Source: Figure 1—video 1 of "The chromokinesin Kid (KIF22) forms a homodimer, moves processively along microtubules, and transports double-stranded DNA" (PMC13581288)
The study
The authors purify full-length Kid, a kinesin-10 motor with an N-terminal motor domain, a short coiled-coil and a DNA-binding tail, and study its oligomeric state and its behaviour on microtubules in vitro. No cells are filmed.

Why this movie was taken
It is part of the basic description of the full-length motor. Xenopus Kid fused at its C-terminus to mScarlet (made in Sf9 insect cells) was added to taxol-stabilised porcine-brain microtubules fixed to a glass chamber and filmed by TIRF microscopy; the matching kymograph used 20 pM motor and 2 mM ATP. Single greyscale panel; bright spots should be mScarlet-tagged Kid. Microtubules carry a separate far-red dye and do not appear to be shown, so their position and polarity are not marked (channel inferred, not labelled). Recorded at 0.5 fps (2 s per frame), played at 25 fps; the file seems to contain repeated frames (361 frames, about 301 distinct). Field 30 × 7 µm, about 0.11 µm per pixel. No clock or scale bar seen.

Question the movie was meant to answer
How do individual full-length Kid spots behave over time when they are on microtubules?

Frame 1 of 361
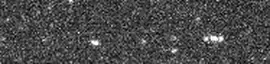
Kid is a chromokinesin. In dividing cells its tail grips chromosome DNA while its motor domain hydrolyses ATP to step toward microtubule plus ends, helping push chromosome arms away from the spindle poles. Here that system is reduced to purified full-length Xenopus Kid, surface-fixed taxol-stabilised microtubules and ATP, with no DNA mentioned. A kinesin usually walks far only if at least one motor head stays attached at each step, which normally takes two heads working together. How long a Kid spot stays bound, and whether it travels, therefore bears on whether the motors act singly or as pairs or larger assemblies.

At the start, Kid is sparse, as expected at picomolar concentration. One bright spot stands alone, a tight row of about three spots spans roughly 2 µm, and a few dimmer spots barely clear the noise. TIRF favours molecules held at the surface, since freely diffusing ones blur away. The isolated bright spot and the row fall close to one shallow line, so they probably share an unseen microtubule; spots off it may sit on the glass or on another filament. The brightest spots may hold several Kid molecules, but one frame cannot establish copy number, nor show movement or direction.

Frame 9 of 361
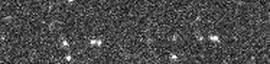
Kid is exchanging between solution and the surface, while bound spots shift by only a fraction of a micrometre over roughly 13 s, and not all the same way. In the row, the outermost spot on the side nearer the isolated spot backs about 0.5 µm toward it, roughly 40 nm/s. The spot at the row's other end closes on the middle one within a few seconds until they cannot be told apart. Against this, a dim Kid between the isolated spot and the row moves about 0.4 µm toward the row. One plus end cannot explain both directions along one line, so diffusive sliding probably contributes; a second, oppositely oriented microtubule alongside is the alternative. Both behaviours in one motor have precedent: KIF1A dimers diffuse along microtubules as well as walk (PMC2661964).

The isolated bright spot resolves into two about 0.7 µm apart, so it was probably at least two Kid spots from the start. Its outer member also shifts toward the row.

Two new spots appear late, probably landings. A lower spot jumps about 0.8 µm sideways between recordings, then holds, more like rebinding or a fast slide than walking.

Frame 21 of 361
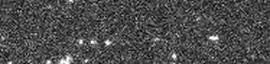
Kid now shows directed, ATP-driven walking: three spots travel the same way on what is probably one microtubule. Over roughly 20 s, the spot behind the resolved pair advances about 1.7 µm toward it (about 85 nm/s on average), with slow stretches and bursts. The pair's leading member moves about 1 µm in the same direction (near 50 nm/s), while its partner stays put, ruling out stage drift. Farther ahead, the dim Kid gains another 0.8 µm or so. The shared direction is probably toward the plus end. At one tubulin dimer per step, the longer run would take some 200 steps, hard for one head alone, so cooperating heads or a tail tether to the microtubule are likely.

The row's bright part also holds, perhaps because its Kid is inactive or stuck. Its dimmer spot backs only another 0.2 µm or so against the walkers, then disappears, as a sliding Kid that never engaged its motor might. Smeared spots along the lower edge last single recordings, so Kid there is binding briefly or moving fast during the exposure.

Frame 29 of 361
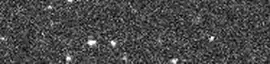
Kid keeps walking one way along the probable shared microtubule. Over roughly 13 s the leading spot pauses, then advances about 0.6 µm, while the trailing one gains about 1 µm and runs up to the stationary Kid between them until the two blur together. Whether it stops, or could pass on another protofilament lane, cannot be told yet. Pauses between runs suggest weakly bound or inactive phases, or obstacles.

Farther ahead, two dim Kid spots move the same way: the one already walking, and a second that appears behind it and advances about 1 µm at roughly 100 nm/s. Dim and bright Kid therefore both walk, so a bright spot, which may hold more molecules, is not required.

Below them, another Kid spot shifts about 0.6 µm almost at right angles, mostly in the last few recordings. It has so far wavered about one place, so it is probably on a separate, crossing microtubule, but walking cannot yet be told from diffusion.

The crowd at the lower edge shrinks to one spot, and the row dims to a single spot in the latest frame, by detachment or bleaching.

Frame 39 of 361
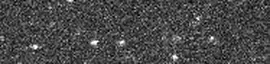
Kid's leading walker keeps up a steady run, advancing about 0.9 µm in roughly 17 s (about 55 nm/s) with no obvious pause until the very end. It has now gone the same way through several intervals without letting go, which further disfavours diffusion and fits ATP-driven, processive stepping. Farther ahead, a dim Kid gains about 1.6 µm at roughly 100 nm/s and runs straight across a faint, fixed spot on the line, so a bound neighbour need not stop a walker.

Behind the leader, the merged Kid rounds up, then shifts slightly and stretches in the walking direction. The trailing walker is probably starting to emerge past its stationary neighbour, as a change of protofilament would allow; the two nudging forward together is another possibility.

Kid on the crossing path goes back about 0.5 µm the way it came. That reversal fits diffusion along a microtubule better than walking. A still Kid near the lower edge vanishes between recordings, so it detached, blinked or bleached. A bright new Kid spot lands behind the walkers. Binding therefore ranges from momentary contacts to long runs, with back-and-forth sliding as a further mode.

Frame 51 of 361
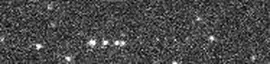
Kid overtakes Kid on the shared track. The merged spot splits within about 7 s: one Kid stays at the original stationary site, while the other draws about 1.4 µm ahead of it by the end of the interval, at first slowly and then faster (about 50 nm/s on average once separated). The trailing walker has probably passed its bound neighbour on another protofilament, which disfavours the two being pushed forward together. Single kinesin-1 motors usually stall or detach at obstacles, so passing hints at easy side-stepping, rapid rebinding or more than one motor per spot (PMC6783262). A swap, with the resting Kid starting to walk as the newcomer stopped, cannot be excluded.

The leading walker, steady before, now pauses for nearly the whole 20 s without letting go. Its hold therefore outlasts its stepping. A new Kid spot appears about 0.7 µm behind it, probably landing from solution. Farther ahead, the dim walker gains another 1 µm.

The recently landed Kid further back creeps about 0.4 µm in the same direction, then stalls. Kid on the crossing path swings out again by about 0.6 µm, partly in one burst, so it is shuttling along its microtubule. The still Kid at the lower edge returns to the place where it was lost, by blinking or rebinding.

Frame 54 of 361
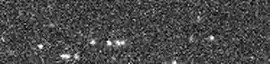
The Kid that overtook its neighbour keeps walking, gaining another 0.4 µm or so in about 5 s (roughly 75 nm/s) while the leading walker stays paused. The Kid that landed between them edges perhaps 0.15 µm toward the leader, too little to call a run. Neighbours on one probable microtubule therefore move or rest independently, so pausing is probably a property of each bound motor or its local track, not of shared conditions such as ATP supply.

The stationary Kid behind dims abruptly in the latest recording without shifting. One of several Kid molecules there probably detached or bleached, supporting more than one at that site.

At the lower edge, a single compact Kid spot gives way within one recording to a streak nearly 1 µm long and a second spot ahead of it. New landings are likely, though fast sliding during the exposure could also smear the signal. Their alignment parallel to the main track hints at another microtubule there.

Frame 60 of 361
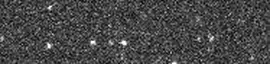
Kid that had stalled at the back of the main line restarts, and a stall is therefore a reversible state. Over about 10 s it advances about 1 µm in the established direction, most of it in the first half (roughly 150 nm/s), then slows without letting go. Farther along, a dim Kid moves the same way at about 85 nm/s toward the distant immobile one. That distant Kid is probably on a microtubule rather than stuck to glass, as I had suggested.

At the front, the recently landed Kid closes its half-micrometre gap until it and the paused leader appear as one spot; the merged spot then edges forward. The overtaker gains only about 0.2 µm, pauses and dims.

The stationary Kid regains its brightness, so its earlier dimming was probably blinking or noise and no longer supports loss of one of several molecules. The lower-edge streak and its neighbour vanish by the next recording, which fits brief contacts that never become runs.

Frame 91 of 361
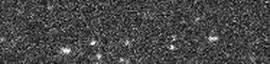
Kid alternates runs and rests on the shared track, and some runs now end abruptly. The rear Kid, previously stalled, walks about 2.6 µm in roughly 25 s (near 105 nm/s), then vanishes about 2 µm short of the stationary Kid. It therefore probably detached or bleached rather than being stopped by its neighbour.

At the front, the merged pair separates: one Kid gets about 1 µm ahead within 8 s and disappears, while its partner rests. The overtaker restarts, moves about 0.8 µm, pauses behind that resting Kid, then merges with it. The combined signal stretches forward, a dim Kid stands about 0.7 µm ahead, and both it and the resting site go dark within a few seconds. A weaker Kid is back near the resting site about 7 s after it darkened, by blinking or rebinding.

Farther along, the dim walker slows to about 50 nm/s and reaches the distant immobile Kid, so both share a microtubule. Followed from the first frame, it covered about 7 µm in two minutes (near 60 nm/s), if it was one Kid throughout. The merged signal brightens briefly, then falls back, so the walker was probably lost on arrival.

Late in the interval, three Kid spots lie on a slightly oblique line below the main one. The middle one has advanced about 1 µm in the past 25 s, which suggests a second microtubule there.

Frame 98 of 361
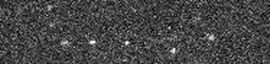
Kid on the main track is mostly in its held state: over roughly 12 s two bound spots stay within the flicker, with no directed run along that line. One regains brightness, so its recent dimness need not mean Kid was lost. At another site, a signal that looked double shrinks to one compact spot without travelling on, so one Kid probably detached or bleached, although the two may simply have merged.

Below the line, Kid creeps about 0.4 µm away from it, mostly in the first half, then nearly stops. This slow shift follows the same crossing path that another Kid used earlier, which favours a crossing microtubule, though it is short enough to be diffusion.

On the oblique line, the middle Kid advances about 0.5 µm in 8 s (near 70 nm/s) before it fades, so a microtubule there becomes more likely. The bright Kid at the line's rear end blinks in and out, and each time it returns it is displaced sideways, about 0.8 µm in all, and smeared. That is hard to explain by stepping along a track. Probably that microtubule is fixed to the glass only in part, and its free end swings through the TIRF field carrying Kid. Separate landings are the alternative.

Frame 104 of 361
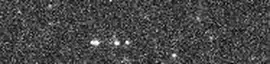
Kid on the crossing path starts moving again after nearly stopping. Over about 10 s it goes another 0.5 µm or so (near 50 nm/s) away from the line of bound Kid, with about half the gain in one 2 s burst. Together with its earlier shift, it has covered roughly 0.9 µm without clear reversal, which favours walking on a crossing microtubule over the diffusion I had left open.

The brightest bound Kid brightens, then lengthens along the line by about 0.3 µm, mostly on one side, so a second Kid has probably bound beside it. Between it and its dimmer neighbour, another Kid appears, then sits about 0.5 µm farther from that neighbour one recording later. A single step that large (near 240 nm/s), against the direction of the runs, is more likely sliding or rebinding than walking.

Toward the rear, a bright, smeared Kid shifts about 0.6 µm across the main line in one recording, holds briefly, dims and disappears. It again fits Kid carried on the swinging free end of a loose microtubule, though two separate landings would look similar.

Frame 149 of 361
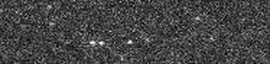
Kid on the main track first slides back and forth, then commits to a long run. Between the bound neighbours, the middle Kid wavers for about 20 s over roughly 0.6 µm, with two or three reversals and no net gain, as expected for diffusive or weakly bound Kid. It then advances about 1 µm in the established direction at 80–90 nm/s and merges with the neighbour ahead. One Kid emerges and is about 1.2 µm ahead within some 20 s, while the other holds. This again fits passing, though a swap remains possible. By the end the leader is still walking, nearly 2 µm ahead, but has dimmed to about half its earlier signal. Bleaching or loss of one of several labelled motors would explain dimming without detachment.

The bright signal behind resolves into two, supporting the suspected second Kid. Their gap slowly widens to about 1 µm over 75 s, far slower than the runs, so one is probably mostly paused.

Kid on the crossing path gains another 0.8 µm, then disappears at the field edge, perhaps walking out of view. In all it has gone about 1.8 µm one way at roughly 40 nm/s. Near the lower edge, Kid settles and stays at a site on the oblique line.

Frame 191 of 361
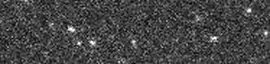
Kid that emerged past its neighbour keeps walking, now as a dim spot: it gains another 4.7 µm in about 65 s (near 70 nm/s), crosses a faint, fixed spot on the line, and is lost about 2.5 µm short of the distant Kid. Counted from the end of its back-and-forth phase, the run is about 8 µm in two minutes, some 1,000 dimer-length steps if it was one Kid throughout. Such persistence needs cooperating heads or a strong second contact with the microtubule. Kid's tail does carry a second microtubule-binding site (PMC9302971). The walker fades as it goes, so its end may be bleaching.

Elsewhere Kid holds. The bright Kid at the rear of the bound line stays put throughout. The Kid ahead of it creeps only about 0.4 µm in the established direction (near 6 nm/s), which suggests rare steps between long pauses. Fixed neighbours rule out stage drift. Kid between them vanishes, reappears about 1 µm ahead of the rear Kid, then fades again, by blinking or rebinding at a favoured site.

Two Kid spots land at the far end and hold for nearly 50 s, so long residence does not require walking. The distant bound Kid brightens at the end, probably as another joins it. Two more have just landed toward the rear, one of them off the line.

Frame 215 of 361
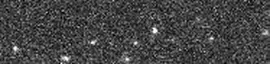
Kid binding splits into brief contacts and long holds over these 40 s, with no clear directed run. Of the two Kid spots that had just landed toward the rear, the one on the line is gone by the next recording. The off-line one flickers in and out near the same place for about 20 s, often smeared, as Kid on a swinging microtubule end would. The distant bound Kid, which I thought had been joined by another, shrinks back to a compact spot, so any partner there was probably short-lived. Such contacts may end before stable engagement, although bleaching could also remove them.

The main-line neighbours stay bound throughout. The rear one brightens and dims in place, and the one ahead gains at most 0.2 µm, so its earlier creep has nearly stopped. One far-end Kid finally disappears after about 80 s bound, shifting by roughly 0.4 µm just before it goes, while its companion at the field edge remains.

A bright Kid lands off the main line and holds for about 15 s without moving, perhaps inactive or on another filament. Two more have just appeared toward the rear, so solution Kid is still available to bind.

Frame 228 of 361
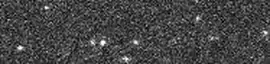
Kid walks again at the rear of the main line, after about 40 s without a clear run anywhere. After an apparent 0.9 µm backward shift between the first recordings, Kid there advances about 1.4 µm in 18 s (near 80 nm/s) in the established direction, without clear reversal. The backward shift was probably one Kid leaving as another landed behind it, though a slip or back-slide followed by a run is possible. The run fits ATP-driven stepping and suggests that the long-held neighbours reflect their own state or local track, not exhausted ATP.

Kid reappears about 1.2 µm ahead of the rear held Kid, where signal came and went before, and then stays put. This strengthens the idea of a favoured binding site, although blinking remains possible. The off-line bright Kid vanishes early, so its hold was finite. Near the lower edge, Kid disappears, returns at about the same place, then vanishes again. The distant Kid lengthens and then dims, perhaps through a brief partner.

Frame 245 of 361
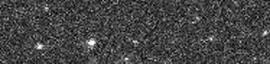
Kid at the rear of the main line sustains a clear, bright long run. It gains another 2.1 µm or so in about 28 s (near 75 nm/s) in the established direction. It starts fast (roughly 150 nm/s), slows to about 35 nm/s, then speeds up again to nearly 100 nm/s, dimming once during the slow stretch. It reappears bright close by, so the dimming was probably blinking. With its earlier advance it has covered about 3.5 µm, some 440 dimer-length steps if this is one Kid throughout. That again argues for cooperating heads or a tail tether.

Farther ahead, Kid at the suspected favoured site holds for most of the interval, then disappears as the held neighbour behind it becomes brighter and broader. Detachment with a separate landing is likely; a 1.1 µm back-slide and merger is possible. Kid at several other sites flickers without travelling, so holding and walking continue side by side.

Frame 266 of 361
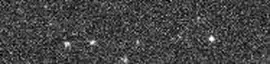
Kid's long run at the rear of the main line ends abruptly. The walker gains about 0.6 µm in 7 s (near 85 nm/s), bringing its run to roughly 4 µm if it was one Kid throughout. It then disappears within about 5 s, still about 5 µm short of the held neighbour. It therefore detached or bleached rather than being blocked there. Another Kid lands about 1 µm behind it, holds for at least 5 s, then leaves without walking.

A dim Kid appears about 2.7 µm behind the held neighbour, fades, and is bright at nearly the same place at the end. That is too far ahead for the lost walker at its usual speed, so it probably bound separately.

The held Kid returns quickly to a compact spot, so any partner it gained was short-lived. The distant Kid becomes two spots about 0.6 µm apart, then one brighter spot between them, suggesting that a newcomer joined it, though blinking or exchange could contribute.

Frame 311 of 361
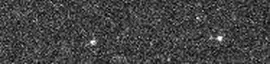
Distant Kid, long nearly immobile, now splits into two populations in different states. A bright Kid draws about 1 µm ahead in the established direction within some 30 s, starting near 60 nm/s, then holds still for about 45 s without letting go. It stops where the row's outermost Kid sat at the start of the movie, and no Kid has been seen farther along, so it may have reached the microtubule's end. A much dimmer Kid remains at the original site, flickering. The newcomer probably walked on, but a swap is possible.

Nearer the rear, the slowly creeping main-line Kid is lost after some 5 min in which it moved only about 1 µm (near 4 nm/s). Kid reappears about 1 µm ahead of the held neighbour, holds for 25 s or so, then advances about 0.6 µm in 7 s and is gone.

The held Kid itself does not advance. Behind it, Kid vanishes, returns in smeared spots, and near the end of the half-minute streaks out as a faint, curved line about 3 µm long that ends at the held Kid. That is probably Kid along the loose microtubule as it swings into the TIRF field. Lower-edge Kid flickers at its usual site throughout.

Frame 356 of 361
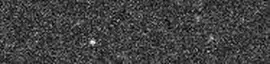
Kid is mostly in its held state on the main line, and loss outweighs movement: over about 75 s no clear directed run appears there. The distant leader that had walked ahead stays where it stopped, dims after roughly 25 s and is gone in the next recordings. Its pause therefore lasted a little over a minute and ended without renewed walking, as a hold at a microtubule end might. The Kid left behind at the original site flickers without moving, so the pair's fates are independent.

Below the main line, some five Kid spots briefly light up in a row nearly 7 µm long, twice within about 5 s, and fade. They trace the same oblique line as before, so probably the loose microtubule settled close to the glass for a moment and showed all its bound Kid. One of them then creeps faintly along it for about 1.5 µm toward the line's fixed part. At that part, near the lower edge, Kid is present for about 50 s, at times resolving into two spots about 0.5 µm apart, then is lost from view.

The rear held Kid has now kept its place for nearly ten minutes with little loss of signal. It is probably inactive or tightly tethered, or its site is replenished by new Kid.

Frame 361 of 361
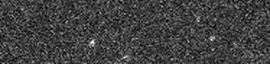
Kid ends the movie held, not walking: over about 8 s the rear held Kid, the distant Kid and another Kid off the main line all keep their places. They brighten and dim from one recording to the next, and the held Kid's outline changes, but none advances. At the lower edge, Kid signal returns as a short streak in the last recording, at a site that Kid has occupied on and off for most of the movie. Rebinding, blinking or a microtubule moving in and out of the TIRF field would look the same.

Over the whole movie, Kid shows brief contacts, holds of seconds to minutes, back-and-forth sliding, and one-way runs, often around 50–100 nm/s, the longest 7–8 µm if made by one Kid throughout. Such runs favour processive, ATP-driven motion with pauses, as expected if two heads cooperate. The movie does not count subunits, however, so a dimer, a larger assembly or one head helped by a tail tether remain to be separated by other measurements, such as brightness or photobleaching steps.

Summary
Kid is a chromokinesin. Its motor heads convert ATP hydrolysis into steps along microtubules, which in cells helps push chromosome arms away from the spindle poles. Here purified Kid alternates between solution and probable microtubules for about 10 min. A first dim Kid walks about 7 µm during the opening two minutes, until it reaches a distant held Kid. From about 13 to 50 s, two brighter spots walk the same way on the same probable track, and by about 83 s one appears to have passed a stationary Kid. Stalled Kid restarts at about 90 s, and runs then alternate with rests, some ending in sudden loss. From about 190 to 315 s one Kid, after wavering back and forth, walks about 8 µm past a held neighbour, dimming as it goes. Holding then dominates, broken by a 4 µm run at about 360–417 s and a 1 µm advance of a distant Kid at about 435–470 s, which pauses for a little over a minute before it is lost. Other Kid slides both ways or walks on a crossing microtubule, and some seems to ride a loose, swinging one. The movie ends with Kid held at a few sites, sparser than before.

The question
The movie answers this well for behaviour and only partly for mechanism. Individual Kid spots make brief contacts, hold for seconds to minutes, slide back and forth, or make one-way runs of about 1–8 µm, often at 50–100 nm/s with pauses. All the long runs on the main track share one direction. Directed motion shows best in frames 1–91, 116–190 and 216–251, against neighbours that stay put and so exclude drift. Holding shows best in frames 191–215 and 311–361. Such runs favour processive, ATP-driven stepping over diffusion, while short reversals show that diffusion contributes. The movie does not establish plus-end direction, because polarity is unmarked, or separate detachment from bleaching. It also cannot count subunits: a dimer, a larger assembly or one tail-tethered head all remain possible. Earlier work described purified KIF22 as monomeric, with a second microtubule-binding site in its tail (PMC9302971).

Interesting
1. Kid signal occupies the rear held site, the distant site and one off-line site for essentially the whole 10 min, with little dimming at the rear site although the display saturates there. That the sites recur is fairly certain; whether the same molecules persist is not. Inactive Kid, aggregates, lattice defects or replenishment could explain it. Two-colour mixing, photobleaching steps and FRAP would help separate these.

2. Kid pauses, restarts and sometimes slides back while neighbours behave differently, and speed within one run varies from about 35 to 150 nm/s. The paper's movie of human Kid shows the same mixture, while that of a KIF1A fragment shows mostly faster, straighter runs, so this is probably a trait of Kid. Tail tethering or autoinhibition could cause it. Comparing tailless Kid, varying salt and ATP, and imaging faster would test this.

3. Kid seems to pass bound Kid several times (frames 29–51 and 132–143, and a dim walker crossing a faint fixed spot at about frame 36), which would imply protofilament switching or separate lanes. Single kinesin-1 motors rarely manage this (PMC6783262). A swap of walker and resting motor could look the same, so my confidence is moderate. Mixing two differently labelled Kids, with the microtubules imaged, would show whether identities really cross. Some walkers are about half as bright as others, so brightness calibration could also tell single labelled subunits from pairs.

